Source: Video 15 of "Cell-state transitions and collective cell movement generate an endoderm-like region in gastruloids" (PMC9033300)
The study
The authors grow 3D aggregates of mouse embryonic stem cells (gastruloids) in FGF and Activin, with a pulse of the Wnt agonist Chiron from 48 to 72 h after plating, and study how germ layer territories form, using live imaging, immunostaining and flow measurements.

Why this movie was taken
It is part of the analysis of cell movements after the pulse. It shows one live aggregate of T-Bra-GFP/NE-mKate2 cells (presumably pulsed), imaged near its midplane by two-photon microscopy. The greyscale image is the T-Bra-GFP reporter of Brachyury; it appears inverted, so darker should mean more signal. Arrows are local tissue velocity, computed by optical flow on a separate dye channel (sulforhodamine B, which outlines cells) not shown here. Arrow colour seems to follow direction (blue up, red down), but no key is given. Images were registered to remove rapid whole-aggregate rotation and translation. Printed clock 78 to 91 h; scale bar 100 µm; reference arrow 1 micron/min.

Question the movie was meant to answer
How do cells move within the aggregate over this period, and how does any movement relate to where T-Bra is expressed?

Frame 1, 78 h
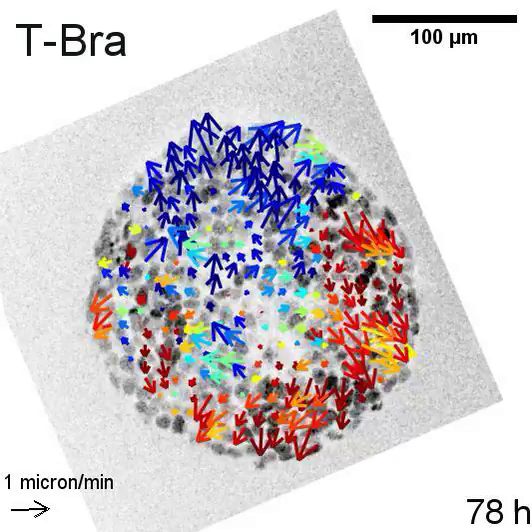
The aggregate is a ball of mouse embryonic stem cells, about 230 µm across, held together by cell-cell adhesion and with no extraembryonic tissue to tell it which end is posterior. Wnt signalling, here boosted by Chiron, stabilises β-catenin, which together with FGF and Activin/Nodal-type signals switches on Brachyury, the primitive streak and early mesoderm gene. In other gastruloids, broad Brachyury expression later narrows to one pole. That could come from cells switching the gene on or off in place, from sorting of cells with different adhesion, or from tissue flow carrying cells along. The velocity map tests the flow contribution.

At 78 h, presumably six hours after the pulse, T-Bra cells are spread around most of the aggregate at very different levels. The strongest are along one flank and the adjoining lower side, so expression is uneven but no single pole has yet formed. The core looks paler partly because it is hollow in places: the dye channel of the same aggregate, shown in a companion movie, has two dye-filled lumens, about 15 and 22 µm wide, ringed by radially arranged cells whose nuclei sit back from the space. Tissue moves at up to roughly 1 µm/min near the rim and more slowly in the core. Opposite sides move apart, with no clear closed circulation. This may be expansion or early reshaping, though cells crossing the plane or imperfect registration could contribute. Fast movement is not confined to the strongest T-Bra cells.

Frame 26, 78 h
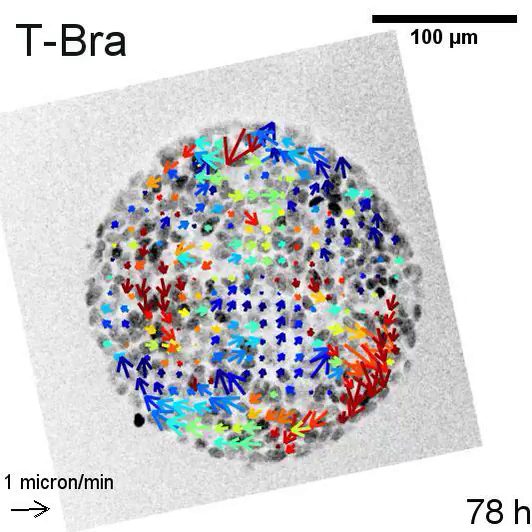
The tissue is rearranging inside a ball that is not getting bigger. Its outline stays near 230 µm across within the same clock hour, so the outward movement I suggested might be expansion is better read as internal flow, with cells probably also entering or leaving the imaged plane.

The broad outward stream on the upper side fades, while the fast movement on the lower flank persists. That stream now bends along the lower rim, and the lower core drifts slowly the opposite way, away from that rim. This hints at a local circulation, with rim cells sliding past the interior and a return flow inside, but the loop is incomplete and imperfect rotation correction could add to the rim component.

T-Bra remains patchy and has not gathered at one pole. Strong cells remain on the flank, while the lower side looks weaker and pale core areas now hold more moderately expressing cells. Transport, plane changes or altered expression could each explain this.

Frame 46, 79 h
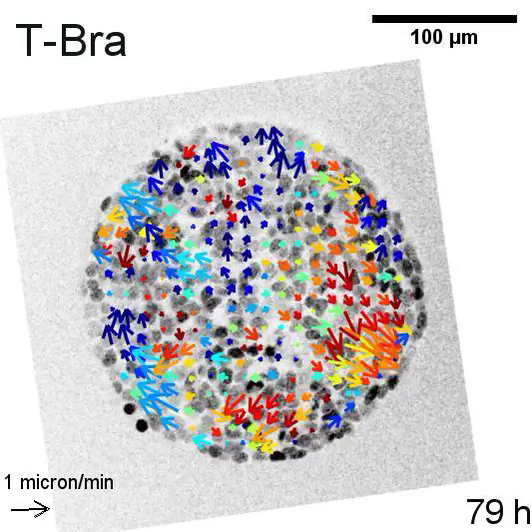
The local circulation I suggested does not hold up. The downward stream inside the left flank and the return drift through the lower core both strengthen for a time, then largely disappear by 79 h. The fast lower-right tissue keeps moving at up to about 1 µm/min, but it turns from running along the rim to pointing mainly outward. The lower side, upper left and top now also move outward. These are regional movements that persist for tens of minutes and then reorganise, as expected of a fluid-like, adhesive tissue.

The ball remains about 230 µm across, so this divergence cannot simply be growth. Cells probably enter from neighbouring planes and displace others, although residual registration error could contribute.

T-Bra is still not polarised. Strong cells appear in the lower core and along the lower and lower-right rim, but others persist at the upper left. The fastest region contains mixed T-Bra levels, so flow and expression are not yet clearly matched. Cell arrival and new expression both remain possible.

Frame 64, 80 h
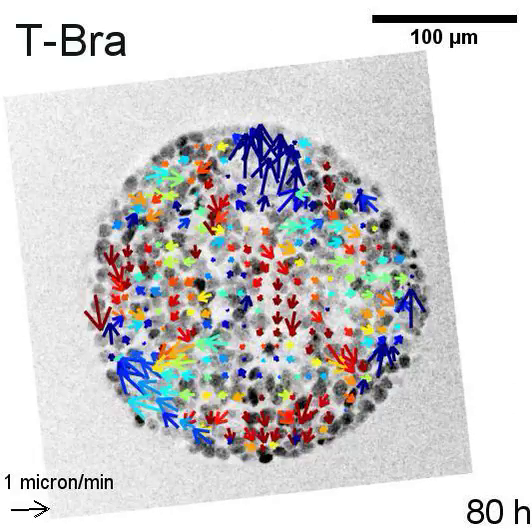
Between 79 and 80 h the tissue reorganises its flow again. The fast outward stream at the lower right collapses early in the interval. The adjoining rim then moves up the flank while the tissue just inside it moves down, so neighbouring cells probably slide past one another. The left rim turns downward, and the core, which was partly drifting upward, becomes mainly downward. Upward movement at the top strengthens to about 1 µm/min or more, and the lower-left outward stream persists.

Opposite rim directions on the two flanks could partly reflect uncorrected rotation, but the lower-left stream runs against that rotation and the core-to-top divergence does not fit it. Circulation therefore remains possible, though no loop closes. With the diameter unchanged, the divergence probably needs cells to enter from other planes.

T-Bra stays scattered, with strong cells along the lower side and parts of both flanks. The fast-moving top contains mostly weak or moderate cells, so high T-Bra does not by itself predict speed.

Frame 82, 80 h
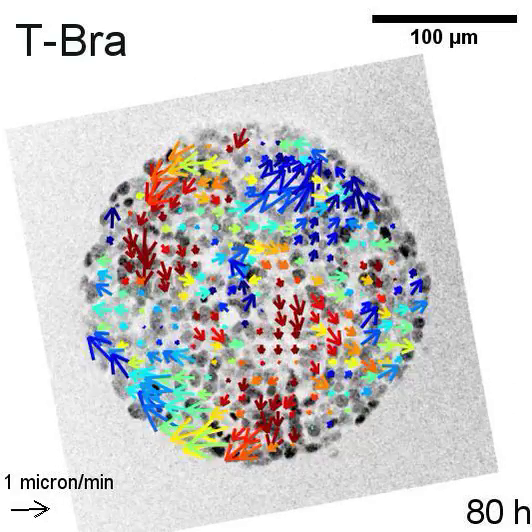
Longer-lived streams now emerge from the shifting flow, with some signs of circulation. Tissue keeps moving upward near the top and downward from the core through the lower side. The top stream shifts toward the upper right, while a new stream runs along the upper-left rim and down inside that flank. Left of centre, core tissue turns upward beside the descending core, so neighbouring cells probably shear past one another. Together, these paths suggest a partial upper-left loop, still not closed.

The lower stream bends left toward the persistent lower-left outflow. The right flank is less stable: it turns downward, then outward and upward again by the end. The left rim also reverses, so residual rotation may contribute there, but it cannot explain the opposing top and bottom streams.

T-Bra remains scattered. Strong cells occur along the lower rim and both flanks, while much of the top is weak. Fast streams cross strong and weak regions alike, so sustained flow has not yet produced a T-Bra pole.

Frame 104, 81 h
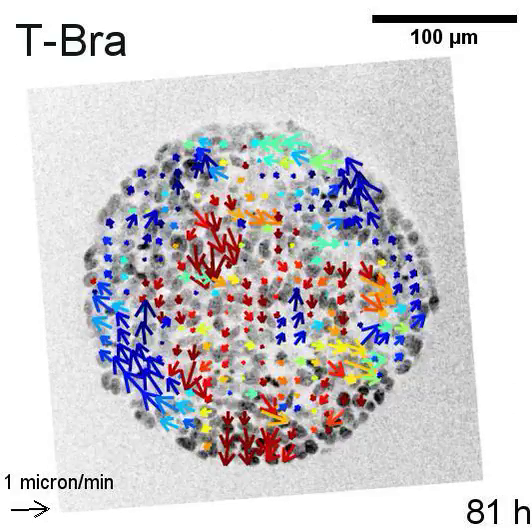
The tissue now organises into its clearest circulation so far: cells move up both flanks while much of the core and lower side moves down. On the right, downward flow inside the flank turns outward low down and joins a rim stream moving up at about 1 µm/min. By 81 h the right side of the top rim slides sideways toward the midline, a partial upper return, while a strong descending stream forms in the upper core. On the left, the lower outflow steepens into upward movement. This suggests two counter-rotating loops, which whole-aggregate rotation cannot produce because it would move the flanks oppositely.

The partial upper-left loop I proposed does not last: its descending rim stream fades and reverses, while descent shifts toward the core. The new loops are also imperfect, since a core patch turns upward and the bottom still moves outward.

T-Bra remains scattered, though the lower and lower-right rim is rich in strong cells and the top is mostly weak: strong signal is now about twice as common in the lower part as in the upper. The core flow heads toward that richer side, but transport is not yet shown to build it.

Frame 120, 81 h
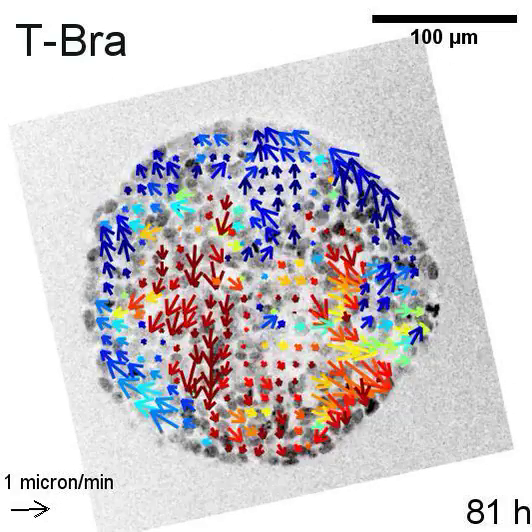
The paired circulation persists through the interval and sharpens on both sides, even as its upper part opens. Cells keep climbing both flanks, fastest along the upper-right rim at about 1 µm/min or more, while descent concentrates into two streams. One lengthens left of centre from mid-core toward the lower side. The other strengthens inside the right flank, then turns out through the lower right. Residual rotation cannot produce this, since both flanks still rise.

The top rim, which had been sliding sideways toward the midline, turns outward: it and the upper core right of centre now move upward, so the loops do not close there. With the outline barely changed, cells probably leave the plane at the top.

T-Bra remains spread through the aggregate, with the lower side richer than the top. A pale patch stands out in the slow core between the streams. It is not newly emptied of T-Bra cells: the dye channel of the same aggregate shows a lumen there, close to 20 µm wide and present since 78 h, with nuclei set back around it, and the two streams pass on either side. Strong cells line the lower-right rim beside the outflow, but also occur in the upper-right flank, so transport remains unproven.

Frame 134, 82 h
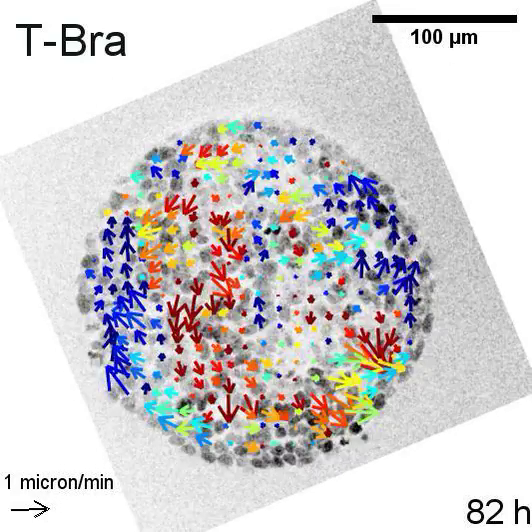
The paired circulation persists into 82 h but becomes lopsided. On the left the loop's lower part is more complete: cells still climb the rim, now fastest low on that flank, while descent left of centre extends from the upper interior to the lower side and feeds a slower leftward outflow. The upper part does not close. The top's upward stream fades, and tissue at the upper left turns left and downward, away from the descending stream rather than into it. Cells inside the left flank also move outward at mid-height to meet the rising rim, which shortens the path.

On the right, cells still rise, but more slowly at the upper rim, and the inner descent shrinks to the lower flank. There, streams from above and from the core converge near the rim at roughly 1 µm/min. Since the outline does not bulge, cells probably turn up the rim or leave the plane.

T-Bra is strong in many cells along the lower and lower-right margin, while the adjoining core around the lumen stays pale. Flow toward this margin is compatible with accumulation, but strong cells also remain high on the right flank, so no single pole has formed and local expression could contribute.

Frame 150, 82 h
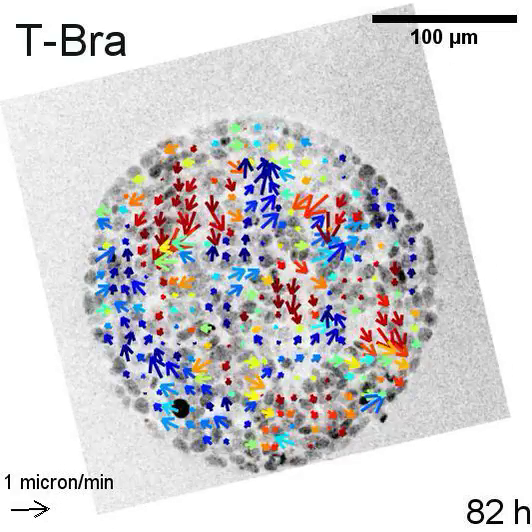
The paired circulation breaks into smaller, opposing streams. Descent left of centre retreats to the upper interior, and tissue below it turns upward and left, removing the downward core-to-bottom path of the left loop. Both flanks still rise for much of the interval, but more slowly by the end, especially on the right. A new upward stream builds beneath the top, directly beside the remaining descent, so neighbours probably shear past one another, as in a fluid-like tissue.

The most durable feature is the lower-right convergence, still near 1 µm/min, although its outflow along the lower side weakens. With the outline unchanged, cells there probably leave the plane.

T-Bra is unevenly spread rather than gathered at a pole: strong cells persist at the lower-right margin and the upper-right flank, while strong signal in the upper part is about half as common as in the lower. A round, intensely bright body at the lower left appears too abruptly for gradual reporter accumulation, and then barely moves. The dye channel of the same aggregate shows a round, dye-filled body about 16 µm wide at that place for more than an hour beforehand. It is therefore probably a dead, leaky cell or debris in a pocket, not new Brachyury expression.

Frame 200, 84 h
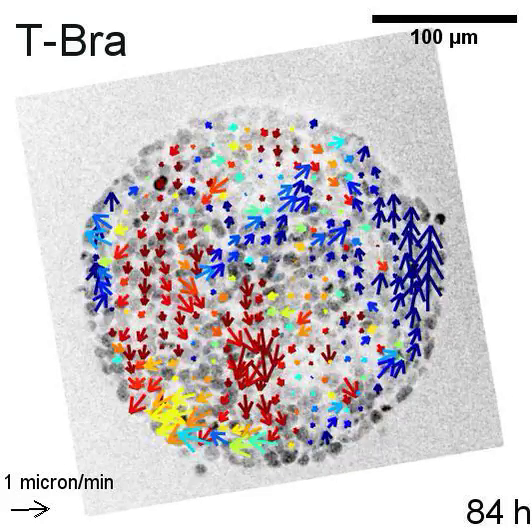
The tissue rebuilds a large-scale circulation after a brief lull. Cells first keep streaming up beneath the top and down through the lower core, then both streams weaken. Upward flow next surges through the upper-right core and finally concentrates along the right rim at 1 µm/min or more, while descent spreads inside the left flank and strengthens in the lower core. That descent feeds a leftward outflow along the lower-left rim, and the upper-left rim now rises. Two counter-rotating loops are therefore partly restored. Residual rotation could add to the right-up, left-down contrast, but not to the leftward flow below.

The lower-right convergence I called durable ends: its cells turn up the rim, then briefly downward, then upward again.

T-Bra is becoming graded from end to end. Strong cells remain in the core, lower rim and flanks, but the upper part loses signal while the lower part changes little, so strong signal is now several times more common below. Loss at the top, rather than gain at the bottom, makes the difference: cells there may switch T-Bra off, or rising rim cells with less T-Bra may replace them. The fastest right rim is not the most strongly expressing region. The pale lower-right interior is still the lumen. The bright lower-left body fades within about an hour of appearing, while the dye-filled body at that place persists, as expected of a dead cell losing its reporter rather than of a live cell.

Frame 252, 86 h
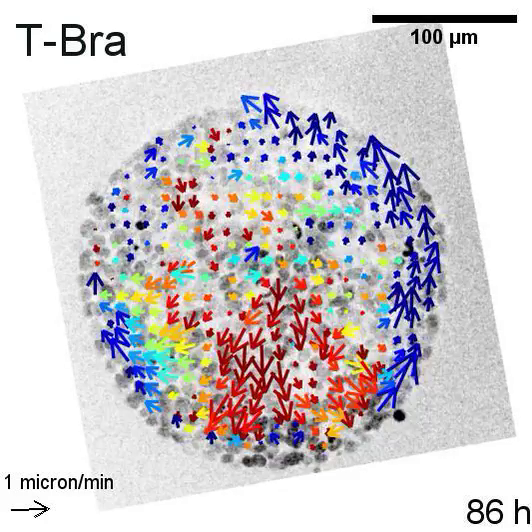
The paired circulation now becomes the aggregate's dominant and most persistent motion: rim cells climb both flanks while core cells descend, often at about 1 µm/min. Descent inside the left flank fades as the core stream widens. Low down, this stream fans left and right to feed the rising rims, making the lower turns fairly complete. By 86 h the right rim stream has extended up to the top, while the left rise has retreated to the lower flank. A rightward flow crosses the upper core around 85–86 h, then weakens, so the upper return stays incomplete and cells probably cross the plane there. The lumen in the lower core shrinks from about 18 to 10 µm in the same period.

One possible driver is surface tension rising from bottom to top, which would pull rim cells upward and force a return through the core; tension is not measured here.

T-Bra is now clearly graded: strong cells line the bottom rim and occur in the core and flanks, while the top has lost most of its strong cells. The lower part has kept its level but not gained, so the pole emerges mainly by loss at the top. In other gastruloids, optical flow also shows T-positive cells moving toward the future posterior and T-low cells moving away (PMC11607688). The descent here points at the richer side, though its cells also turn away sideways, so transport may help alongside local loss of expression.

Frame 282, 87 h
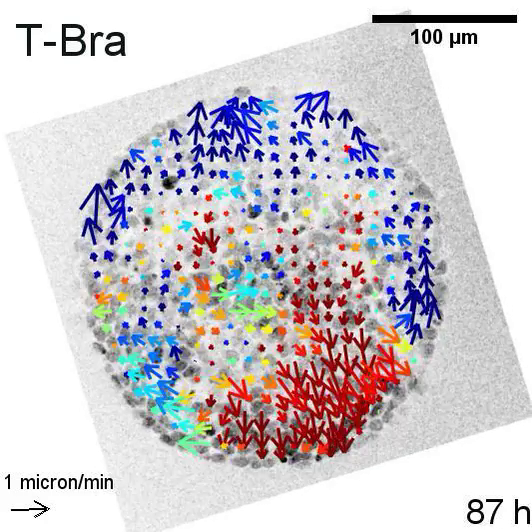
The paired circulation persists, but its descending limb changes route. The broad core stream weakens, and a fast stream forms left of centre, lengthens toward the lower side and then fades. Descent next builds through the lower right at about 1 µm/min or more. Meanwhile the left rise, which had retreated low, returns along the upper-left rim and reaches the top. The right rise shortens to mid-flank. Cells still climb both flanks, so residual rotation cannot explain the pattern.

The lower-right turn that looked fairly complete at 86 h now opens: rim and interior cells there descend together instead of feeding the right rise, while lower-left tissue still turns outward and up. The top and bottom move outward with little change in outline, so cells probably cross the plane at both ends.

T-Bra now differs more clearly between ends: the top is mostly weak, and strong cells line the bottom and lower-left rim. Descent toward the richer side could help concentrate them, but T-Bra cells also remain in the core and flanks, and local expression is not excluded.

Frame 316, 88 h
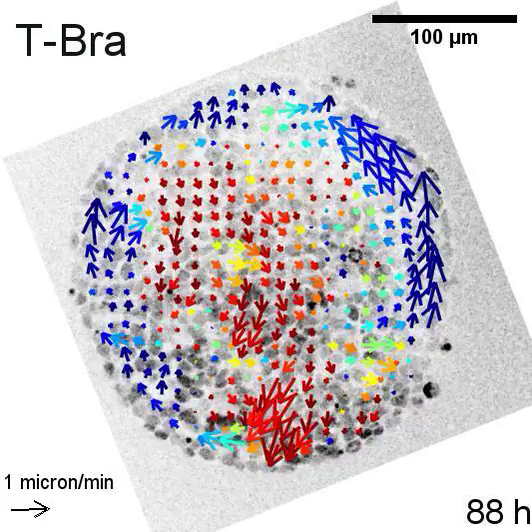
The paired circulation becomes more symmetric and begins to close at the top. The lower-right descent first extends up into the core, then narrows and shifts toward the midline, still reaching the bottom at about 1 µm/min or more. Cells keep climbing both flanks as the right rise lengthens toward the top, where it bends inward along the rim by 88 h. Upper-core tissue, previously rising, now sinks slowly, so rim cells could feed the central descent. The top rim still moves weakly outward, and the lower turns are slow, so some cells probably cross the plane.

The aggregate now measures roughly 270 µm across, so it has grown since 78 h, but far too slowly to explain these velocities.

T-Bra is stronger in the lower half, especially near the bottom and lower flanks, and mostly weak at the top. The central stream points toward that richer end, compatible with flow-assisted polarisation, though local expression or sorting could contribute. Round dark bodies outside the lower-right rim are probably shed, dying cells.

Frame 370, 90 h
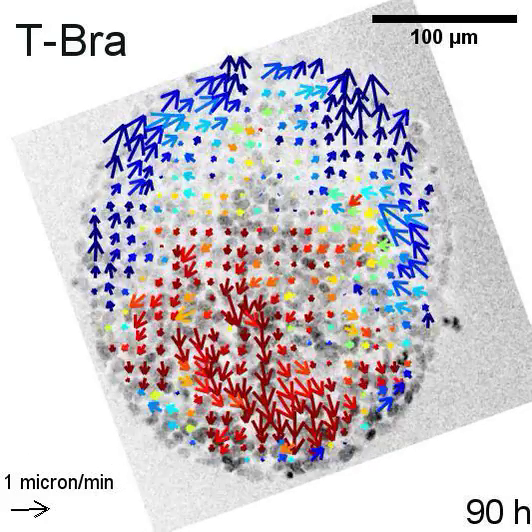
The paired circulation strengthens and lasts through 90 h, with cells climbing both flanks at about 1 µm/min as the lower core descends. The descent pulses: it surges at the bottom and lower right, spreads across the lower core, weakens near the end of 89 h while mid-core tissue slides left, then returns strongly.

The closing top I described at 88 h does not last. The upper core mostly slows or rises and the top moves outward. Instead, some right-flank cells turn inward at mid-height, a partial return. By 90 h the bottom rim is slow beneath the stream, with weak upward turns on either side.

The aggregate is now ovoid along the flow axis, roughly 295 by 262 µm. Its length has risen steadily since 88 h while its width has hardly changed, which fits early axial elongation better than a jump to another plane.

T-Bra remains low at the top, with its strongest cells mainly along the lower rim. This alignment fits flow-assisted polarisation and a possible surface-tension gradient, but the stream also carries weak cells, and sorting or local expression remain possible.

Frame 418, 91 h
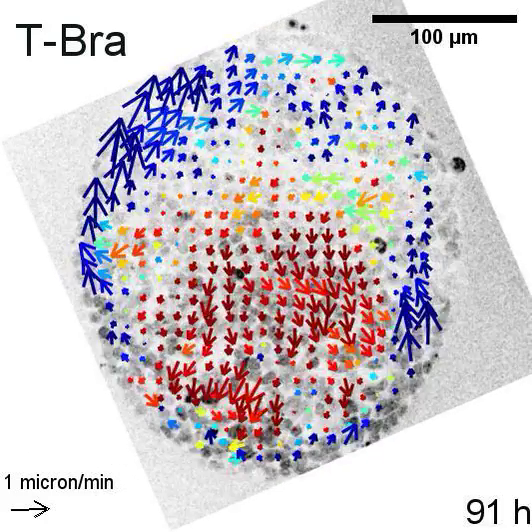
The paired circulation persists to 91 h, with its strongest segments moving. Descent first reaches the bottom at 1 µm/min or more, narrows and weakens there, then rebuilds through mid-core, mainly right of centre. The left rise becomes fastest at the upper left, while the right rise fades and re-forms low on that flank. Slow sinking briefly reaches the upper core, and right-flank cells again turn inward at mid-height. The upper return remains partial: the top moves outward for most of the interval, then slows and slides sideways.

The aggregate now measures roughly 310 by 265 µm. It has lengthened along the flow axis while its width stayed constant, so axial elongation is under way, at least in this plane.

T-Bra is low across much of the upper half and strongest along the lower rim, with moderate cells in the core. The lower part holds its signal without visibly gaining, so the flow is not simply piling up T-Bra cells. Core descent may still help keep expression at this end, with rim flow carrying low-expressing cells away. A bottom-to-top tension gradient remains a possible driver, but sorting and local expression are not excluded. Compact, very dark bodies, including one in the right flank, are probably dying cells.

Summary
The aggregate behaves as a fluid-like, adhesive tissue: its cells exchange neighbours and flow while Brachyury, induced by Wnt with FGF and Activin/Nodal-type signals, becomes polarised. At 78 h T-Bra cells are spread through a ball about 230 µm across, around two small lumens seen in the dye channel of the same aggregate. Until about 80 h, streams reaching roughly 1 µm/min form and reorganise within tens of minutes. By 81 h cells climb both flanks while much of the core descends, giving two counter-rotating loops. These break up late in 82 h, partly recover by 84 h, and dominate from about 86 to 91 h, although the upper return never fully closes. T-Bra becomes uneven over the same period: from about 81 h it falls steadily in the upper part while the lower part largely keeps its level, so the gradient is clear by 84–86 h and strong by 87 h. From about 88 h the aggregate lengthens along the flow axis at nearly constant width, reaching roughly 310 by 265 µm by 91 h. Surface tension rising from the T-Bra-rich to the T-Bra-poor end could pull rim cells upward and drive a return through the core, but this movie does not measure tension.

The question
The movie answers the question partly. It clearly shows how cells move: variable regional flows at 78–80 h give way to recirculation, with the rim moving away from the T-Bra-rich end and the core moving toward it (81, 86, 87 and 91 h frames). Both flanks rise together, which residual rotation cannot explain. The relation to T-Bra is a shared axis that builds up gradually from about 81 h. Local speed does not follow T-Bra level, since weak cells also move fast. Whether flow builds the pole remains open: the lower end does not visibly gain signal, cells were not tracked, only one plane of one aggregate is shown, and sorting, local loss of expression or fading of the reporter could contribute. In other gastruloids, optical flow likewise shows T-positive cells moving toward the future posterior and T-low cells moving away (PMC11607688).

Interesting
1. The pole emerges by loss at the top rather than gain at the bottom. The upper signal falls to under half by 84–85 h and is almost gone by 89 h, while the lower signal falls only slightly. Cells at the top may switch T-Bra off, or rim flow may replace them with low-expressing cells; an overall fading of the reporter could hide some gain below. Confidence is high for the pattern, low for the cause. Because circulation and asymmetry both begin near 81 h, the order does not show which leads. Track individual cells and their reporter levels in 3D, and inhibit actomyosin before 81 h.

2. The loops collapse and re-form, and the descending stream shifts and pulses. Contractility or surface tension may fluctuate, although changes of plane or registration error could mimic this. The lower lumen, present since 78 h, shrinks and is lost around 86–87 h as the core descent becomes dominant, so the early obstacle in the core may matter too. Confidence is moderate. Combine volumetric flow imaging with a myosin reporter and surface laser ablation.

3. The aggregate lengthens along the flow axis from about 88 h while its width holds, probably the start of axial elongation driven by the flow or by oriented rearrangement. Confidence is moderate, because growth continues and only one plane is seen. Measure 3D shape with flow or proliferation perturbed, in several aggregates.

